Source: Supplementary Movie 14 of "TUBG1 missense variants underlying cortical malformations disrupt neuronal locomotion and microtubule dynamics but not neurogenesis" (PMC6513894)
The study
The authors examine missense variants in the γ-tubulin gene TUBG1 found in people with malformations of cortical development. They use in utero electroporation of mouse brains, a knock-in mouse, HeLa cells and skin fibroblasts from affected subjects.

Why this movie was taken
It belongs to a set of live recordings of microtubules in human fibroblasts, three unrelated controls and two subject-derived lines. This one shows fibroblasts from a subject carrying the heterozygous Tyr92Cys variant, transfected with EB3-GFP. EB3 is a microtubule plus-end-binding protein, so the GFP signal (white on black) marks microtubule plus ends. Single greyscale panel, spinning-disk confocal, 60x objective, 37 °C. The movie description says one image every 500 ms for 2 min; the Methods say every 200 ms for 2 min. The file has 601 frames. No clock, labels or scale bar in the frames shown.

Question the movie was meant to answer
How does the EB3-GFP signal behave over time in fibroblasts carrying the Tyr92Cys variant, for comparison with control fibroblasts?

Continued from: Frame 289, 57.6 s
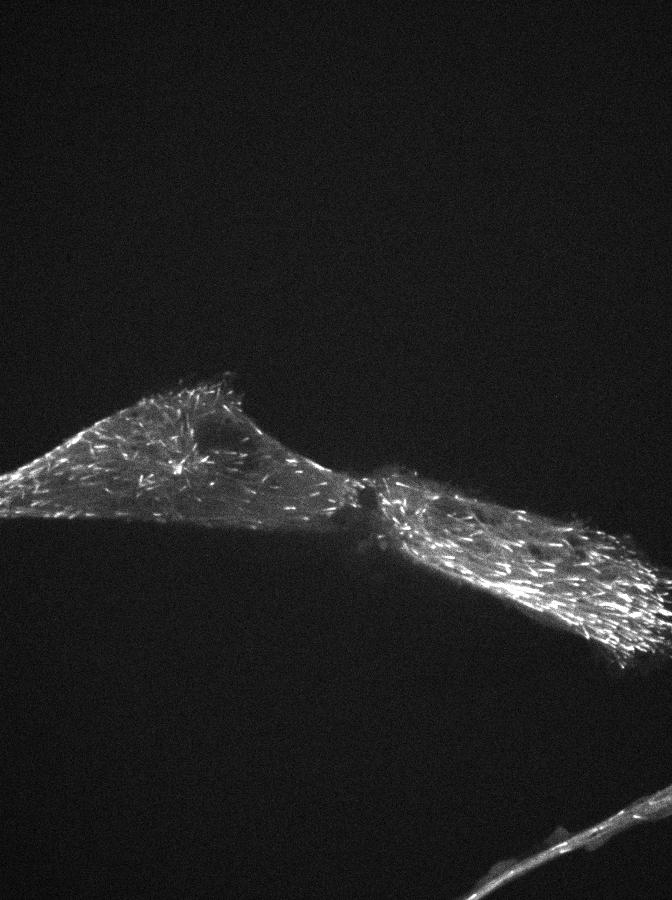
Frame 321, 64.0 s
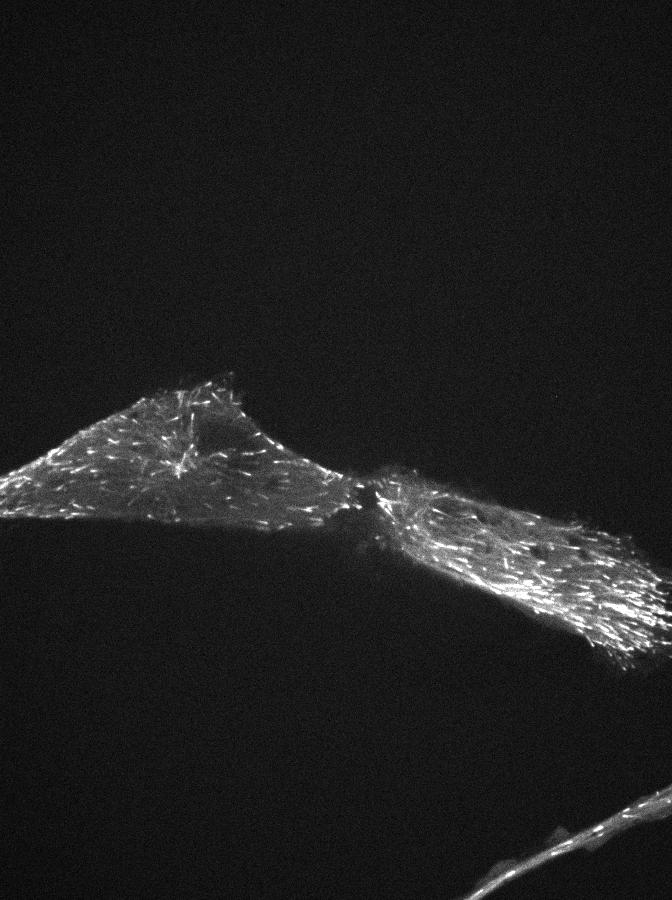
Growing ends pile up at the elongated cell's contact edge. A streak perpendicular to the dark gap strengthens from about 59 s, and oblique streaks join it until they converge on one short stretch of cortex. Several plus ends are probably arriving there and keeping EB3 as growth slows, perhaps through capture at an adhesion, though overlap alone would brighten the spot. Nearby, the redirected end keeps growing along the side margin toward the far end.

The triangular cell's centrosome keeps sending out ends. Short EB3 rays pointing toward the contact arm give way to a steep line of streaks from the unmoving focus toward the peaked margin, skirting the rounded comet-poor area. Several ends probably follow one path, with weak lattice binding joining them. Near the peak, some comets lie along the edge, again fitting turning at the cortex.

In the elongated cell, comets keep appearing over the oval area, and another steep comet emerges in mid-cell near the end, growing toward the opposite side margin. The thin cell shows more separate ends along its bundle, moving both ways. Far-end turnover continues without clear overall decline.

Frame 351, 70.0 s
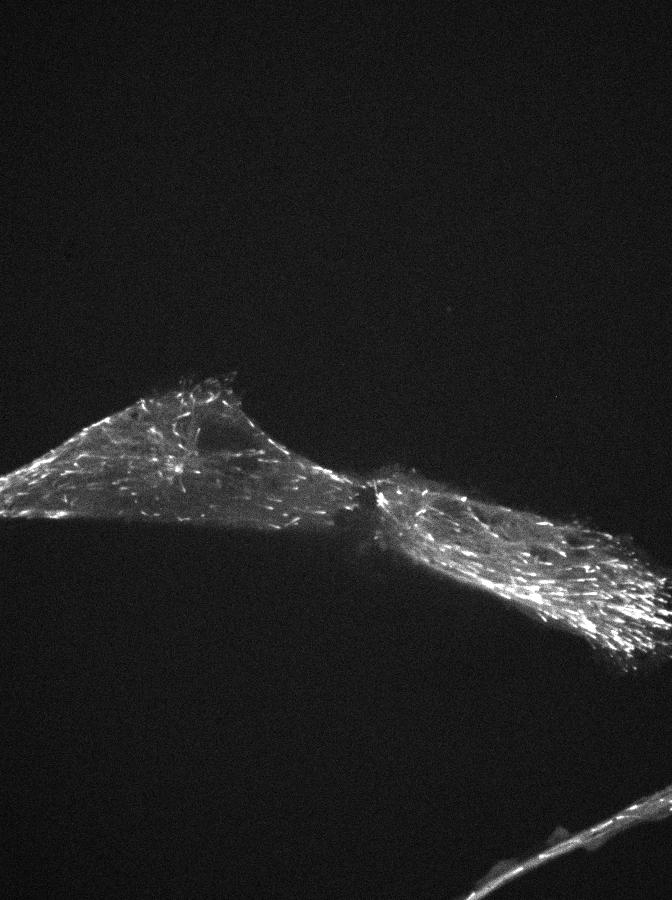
The ends gathered at the elongated cell's contact edge stay there. The converging EB3 streaks condense into a compact patch beside the dark gap, which remains bright to the end of the interval without crossing it. Ends that had merely stopped would be expected to lose EB3 within seconds, so new arrivals or slow, hindered growth probably keep the patch supplied.

In the triangular cell, the steep line of streaks toward the peaked margin breaks up, and by the end the focus is compact, with short EB3 rays on several sides. The line was therefore probably a passing file of growing ends; the microtubules behind them cannot be seen. A hooked EB3 streak now curves beside the rounded comet-poor area, again fitting microtubules that bend as they grow past a bulky organelle.

In the elongated cell, an oblique comet near the oval area draws out over about four seconds into a thin, bent line. Its end may be growing along a curved path, with some EB3 left on the lattice. The steep mid-cell comet advances into the side-margin bundle about three seconds into the interval. Far-end turnover and two-way growth in the thin cell continue.

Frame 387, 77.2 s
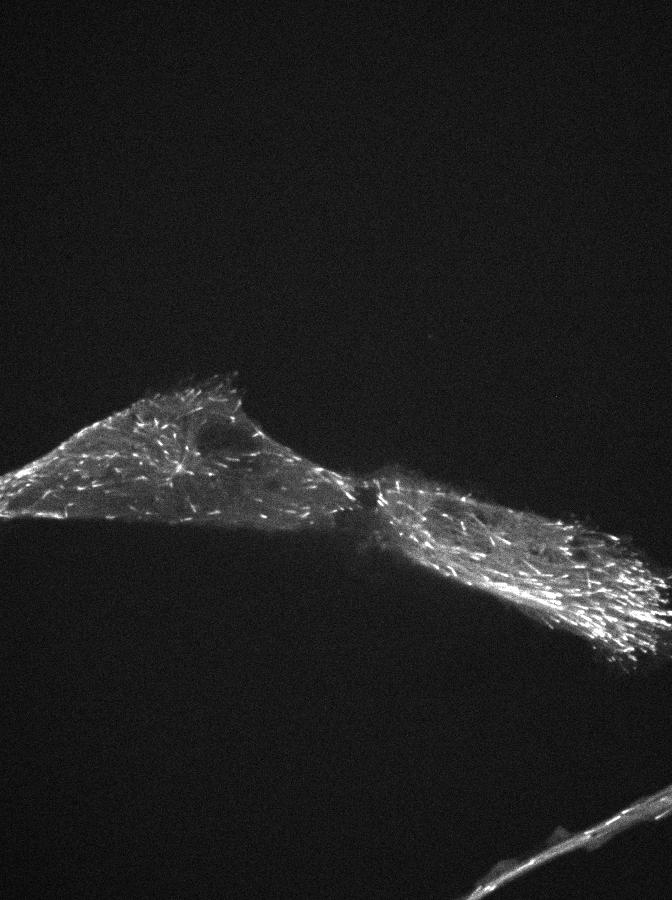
The comets at the triangular cell's peaked margin change direction more than number. Those that lay along this edge are replaced by ones mostly pointing toward it, reaching into the small peak, while EB3 rays remain on several sides of the fixed focus. This fits continued outgrowth, with ends now arriving head-on rather than running along the cortex, whether newly nucleated or regrowing. The hooked streak beside the comet-poor area is lost.

In the elongated cell, the thin bent line fades but does not vanish, and from about 75 s two bright tips diverge at its forward end, one continuing toward the far end and one turning more steeply. At least two ends had therefore shared that path. Two short, steep comets, one over the oval area and one farther along mid-cell, grow toward opposite side margins at about the usual pace, so crossing growth here is not unusually slow.

At the contact edge, the bright patch loosens into separate streaks, as the crowded ends move on or lose EB3. Far-end turnover, the dark gap and two-way growth in the thin cell persist.

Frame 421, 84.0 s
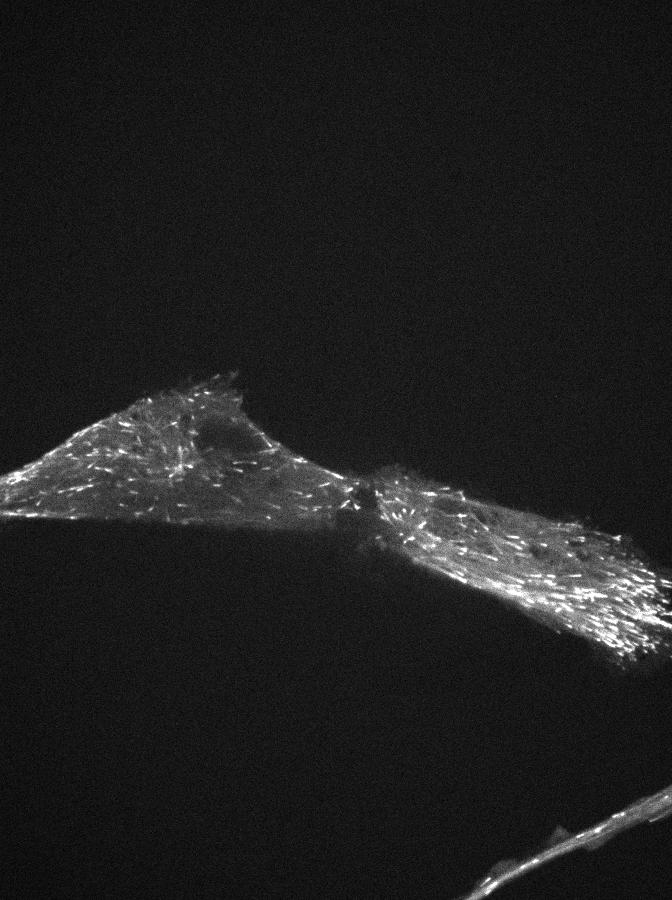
The elongated cell's organising site near the contact becomes easier to see. Over the last three to four seconds, short EB3 comets between the contact and the oval area form a small fan, its members spreading from a shared region and pointing mostly toward the contact. Plus ends probably grow outward from a centrosome or Golgi-linked site there, as the outward motion of earlier comets in this region already suggested. A bright central focus is still missing.

Over the oval area, one of the two diverging tips keeps growing along a steep oblique path, leaving a thin EB3 line behind it. Near the end, another comet appears on the upstream part of the same line. This supports successive ends following one microtubule or bundle, with weak lattice binding behind them. The steep comet over the oval meets a transverse one and merges with it, and the steep mid-cell comet is no longer distinct.

In the triangular cell, the comets near the peaked margin thin out, and a short steep streak replaces the star-like focus. Far-end turnover continues, and ends cross one another along the thin bundle.

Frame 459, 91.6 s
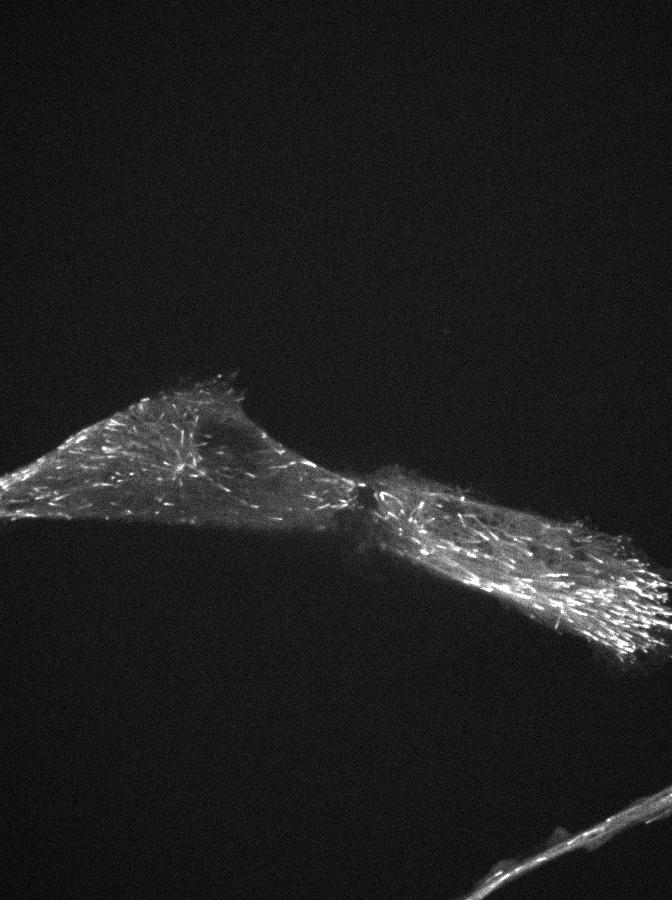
The small fan in the elongated cell disperses outward, which strengthens the case for a local organising site near the contact. Its EB3 comets radiate for the first few seconds, then spread apart as growing ends would. Afterwards a hooked streak lies beside the dark gap, probably where ends turn at the contact rather than cross it. Over the oval area, a short streak and a thin oblique line hold an inverted V for several seconds, fitting ends on crossing tracks. Toward the far end, a steep comet leaves the aligned array early in the interval and grows directly toward the side margin at about the usual pace, its tip nearing the edge by the end. Some plus ends therefore escape the main alignment and head for the lateral cortex.

In the triangular cell, the centrosome regains its star of rays, and a steep file of streaks again runs toward the peaked margin. The EB3 signal is temporary, but the route past the comet-poor area is reused, so older microtubules or the obstacle itself may guide new ends. Two-way growth in the thin cell continues.

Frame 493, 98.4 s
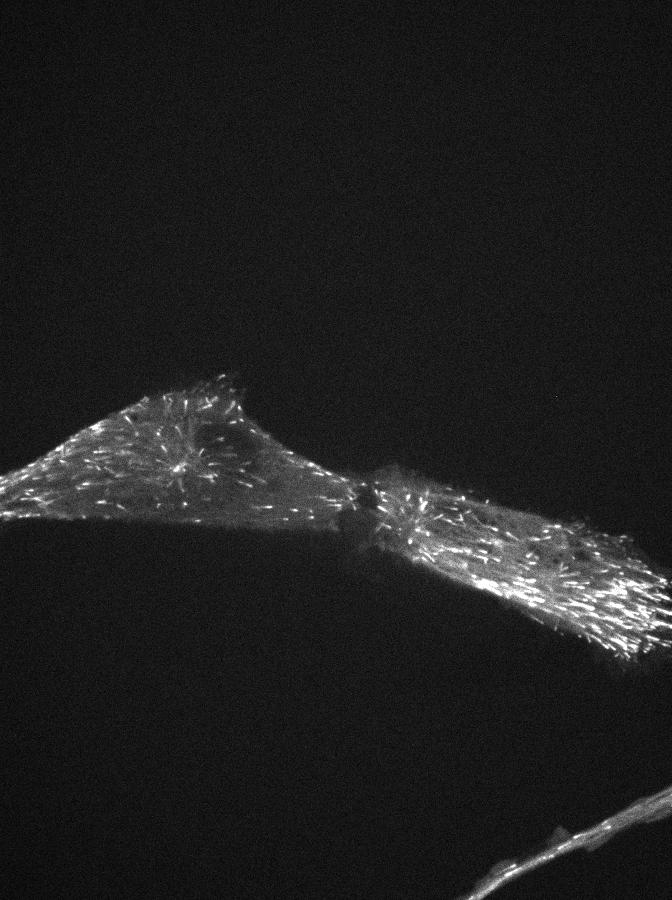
The elongated cell's site near the contact continues to send out growing ends. EB3 comets between the contact and the oval area form a star-like cluster, then open outward by the end with members pointing in several directions. Converging tracks would be unlikely to maintain this outward pattern, so a centrosome or Golgi-linked site is the better reading, although no compact focus like the triangular cell's is resolved.

Over the oval area, the thin oblique line shortens and a smaller V of streaks remains, as ends on crossing tracks slow or tilt. The steep comet at the side margin reaches the cell edge at about 93 s, then stays in place and dims over the next several seconds. Its growth has probably paused there. In differentiating muscle cells, most microtubules reaching the cortex likewise stop and are held near it [PMC1971230].

In the triangular cell, rays persist while the steep file breaks into separate comets and more ends reach the peak. Far-end turnover continues, and ends keep moving both ways in the thin cell.

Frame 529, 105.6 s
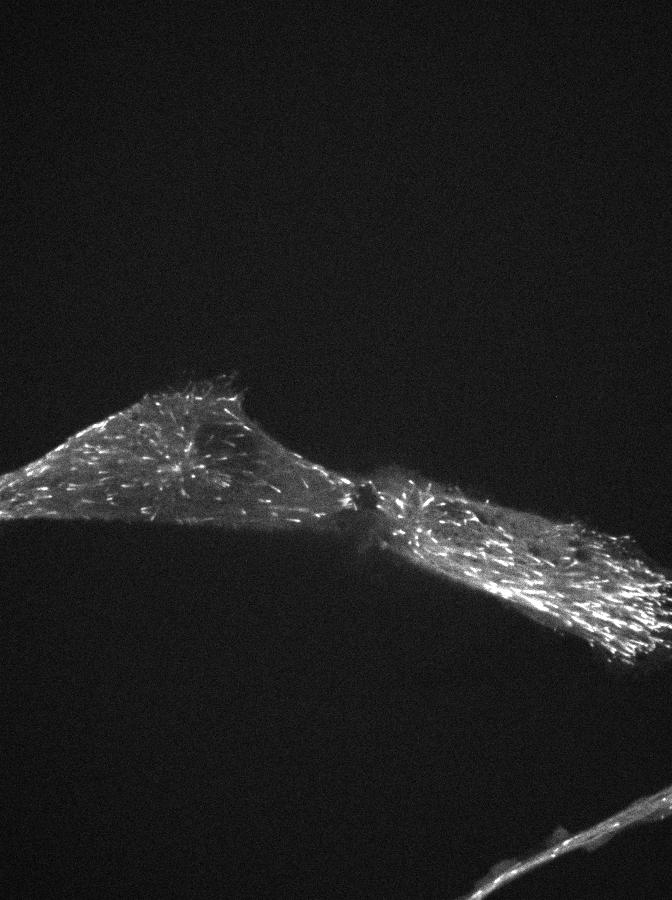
The elongated cell's site near the contact keeps sending out microtubules, and its array now looks more clearly radial. EB3 comets there stay star-like through the interval, then by the end spread into an open ring of short streaks, several pointing away from a shared, comet-poor centre. This fits overlapping, near-continuous output. Growing ends leave a centre that EB3 itself need not mark, so the lack of a compact focus does not argue strongly against a centrosome; a Golgi-linked site remains possible.

Along the oval area, several comets form an arch, and two streaks meet in a small V toward the far end, again fitting deflection and crossing tracks. The stalled steep streak at the side margin fades out, as expected once growth has stopped.

In the triangular cell, rays persist around the fixed centrosome, with outer comets arranged radially toward the peak and contact arm. Far-end turnover and growth within the thin bundle continue.

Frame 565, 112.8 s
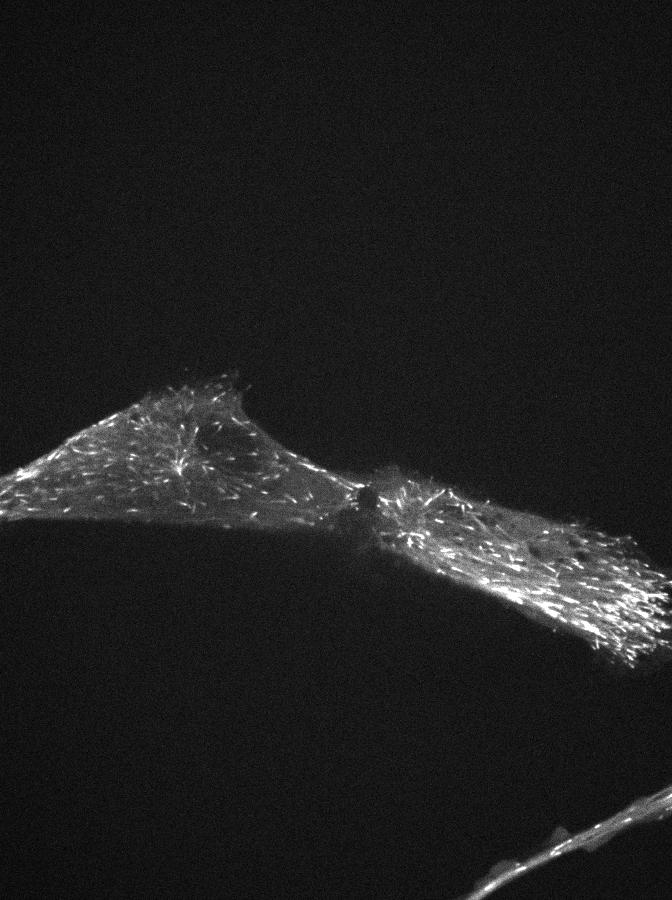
The triangular cell's centrosome sends out several microtubule ends in one direction, and this time the sequence is easier to follow. Its star of EB3 rays first weakens, then the unmoving focus becomes compact and bright. Over the next two to three seconds it opens into paired and then multiple short streaks diverging toward the peaked margin. Several ends probably begin growing almost together and overlap near their origin before separating; focus drift alone would not explain this directed spread. The separate comets farther out along the same route are older ends, since the new ones have moved only a short way. Whether γ-tubulin nucleates them anew or anchored microtubules regrow remains open.

In the elongated cell, streaks stay arranged around the same comet-poor centre near the contact, so its radial organisation outlasts individual comets. Over the oval area, a thin oblique line is drawn out again toward the far end, fitting reuse of a microtubule path with weak lattice binding. Far-end turnover and growth within the thin bundle persist, with no evident overall loss of growing ends.

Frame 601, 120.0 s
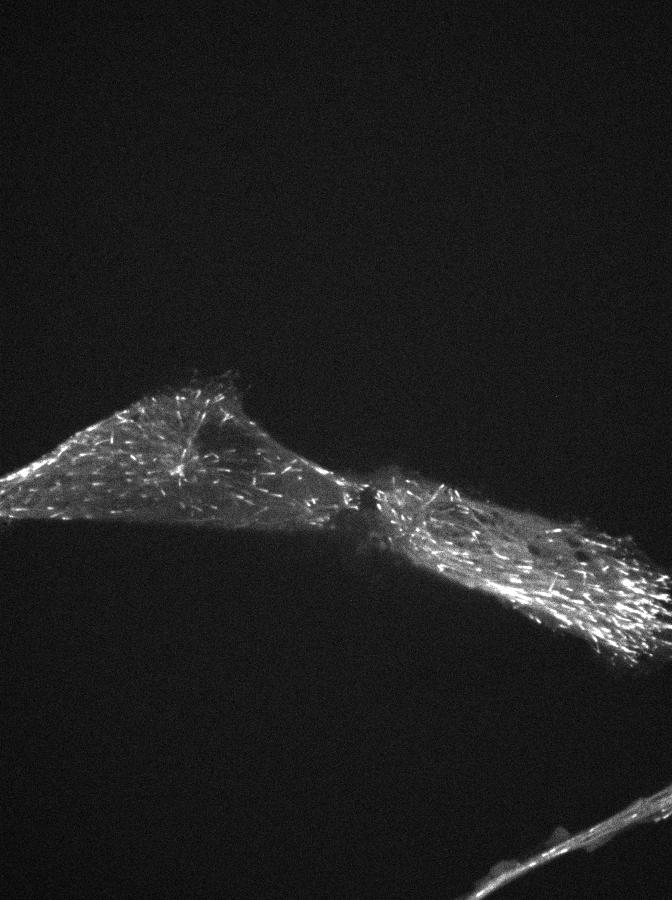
The triangular cell's centrosome sends microtubules along its favoured route again. The fixed focus brightens mid-interval, then a steep file of EB3 streaks runs past the comet-poor area; comets already near the peaked margin belong to earlier departures. More comets also gather in the contact arm, on their own side of the dark gap.

In the elongated cell, shorter, more scattered comets now surround the site near the contact, many still moving outward. A long oblique streak from that region is made by successive ends on one path: a leading tip advances to the side margin by about 117 s and fades there while another follows behind it. A bright comet farther along the cell also advances. Both look nearly stationary because a comet takes several seconds to move its own length.

Far-end growth continues, as do ends moving both ways in the thin cell. Over two minutes, these Tyr92Cys cells sustain plus-end growth and radial outgrowth without visible collapse. Changes in speed, lifetime or nucleation remain possible and need controls.

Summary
Fibroblasts keep their microtubule network renewed by constant growth at plus ends. EB3 binds recently added tubulin and leaves as it matures, so each EB3-GFP comet marks an end that is probably growing, while γ-tubulin complexes start microtubules at their minus ends.

In the triangular cell, comets move outward from a fixed focus, probably the centrosome, from 0 s to 120 s, taking about 40 s to reach the peaked margin. Many skirt a rounded comet-poor area, possibly the nucleus, along a route used again and again (6–12, 57–66, 87–96 and 112–120 s).

In the elongated cell, about 80% of tracked comets move toward the far end, whose visible edge does not advance. Near the contact, comets move outward from a shared region throughout, seen most clearly as a fan or ring at 80–113 s. Ends meeting the cortex behaved differently: one turned along the margin at 54–60 s, several crowded at the contact edge at 59–74 s, and one stalled and faded after 93 s. In the thin cell, ends grew in both directions along one bundle.

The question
In these Tyr92Cys fibroblasts, EB3-GFP forms many discrete comets that turn over for two minutes, with comet number falling only slightly. Individual ends can grow for tens of seconds, and radial and aligned arrays persist. Microtubule growth is therefore not abolished or grossly disorganised.

Compared by the same tracking, the three control movies also show dense comets, and two show clear radial arrays. Median comet speed is 1.8 pixels per second in the triangular cell and 1.5 in the elongated one, against 1.9, 1.9 and 2.4 in the controls. Comet density is 3.4 and 4.8 per 1,000 pixels of cell, against 3.6–3.8. This hints at slower growth with Tyr92Cys, but the triangular cell almost overlaps two controls, each line is one field, and equal scale and frame interval are assumed. The movie therefore answers the question for behaviour, and only suggestively for a difference. Nucleation rate is not measured.

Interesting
1. A microtubule's fate at the cortex varies between neighbouring sites: turning (54–60 s), crowding with EB3 retained (59–74 s) or stalling (93–98 s). The events are fairly certain, their cause is not. Angle of arrival, adhesions or cortical capture proteins could decide. Co-imaging adhesions and CLASP while scoring arrivals by angle would test this.

2. The elongated cell has a probable organising site near the contact, active from the start and lacking a compact EB3 focus. Outward motion from it is well supported, its identity unknown. Pericentrin and Golgi markers, plus regrowth after nocodazole washout, would distinguish a centrosome from a Golgi-linked site.

3. The thin cell's bundle holds growing ends of opposite polarity from about 20 s onward. The opposite movement is certain, but how it arises is not: two overlapping arrays or non-centrosomal nucleation along the bundle would both do it. A wider field and a γ-tubulin marker would separate these.

4. The triangular cell's centrosome reuses one route, but release in pulses is not supported. Tracked departures were spread evenly, two to four per ten seconds, though ends merged at the focus were missed. Volumetric imaging with a centrosome marker would count them properly.

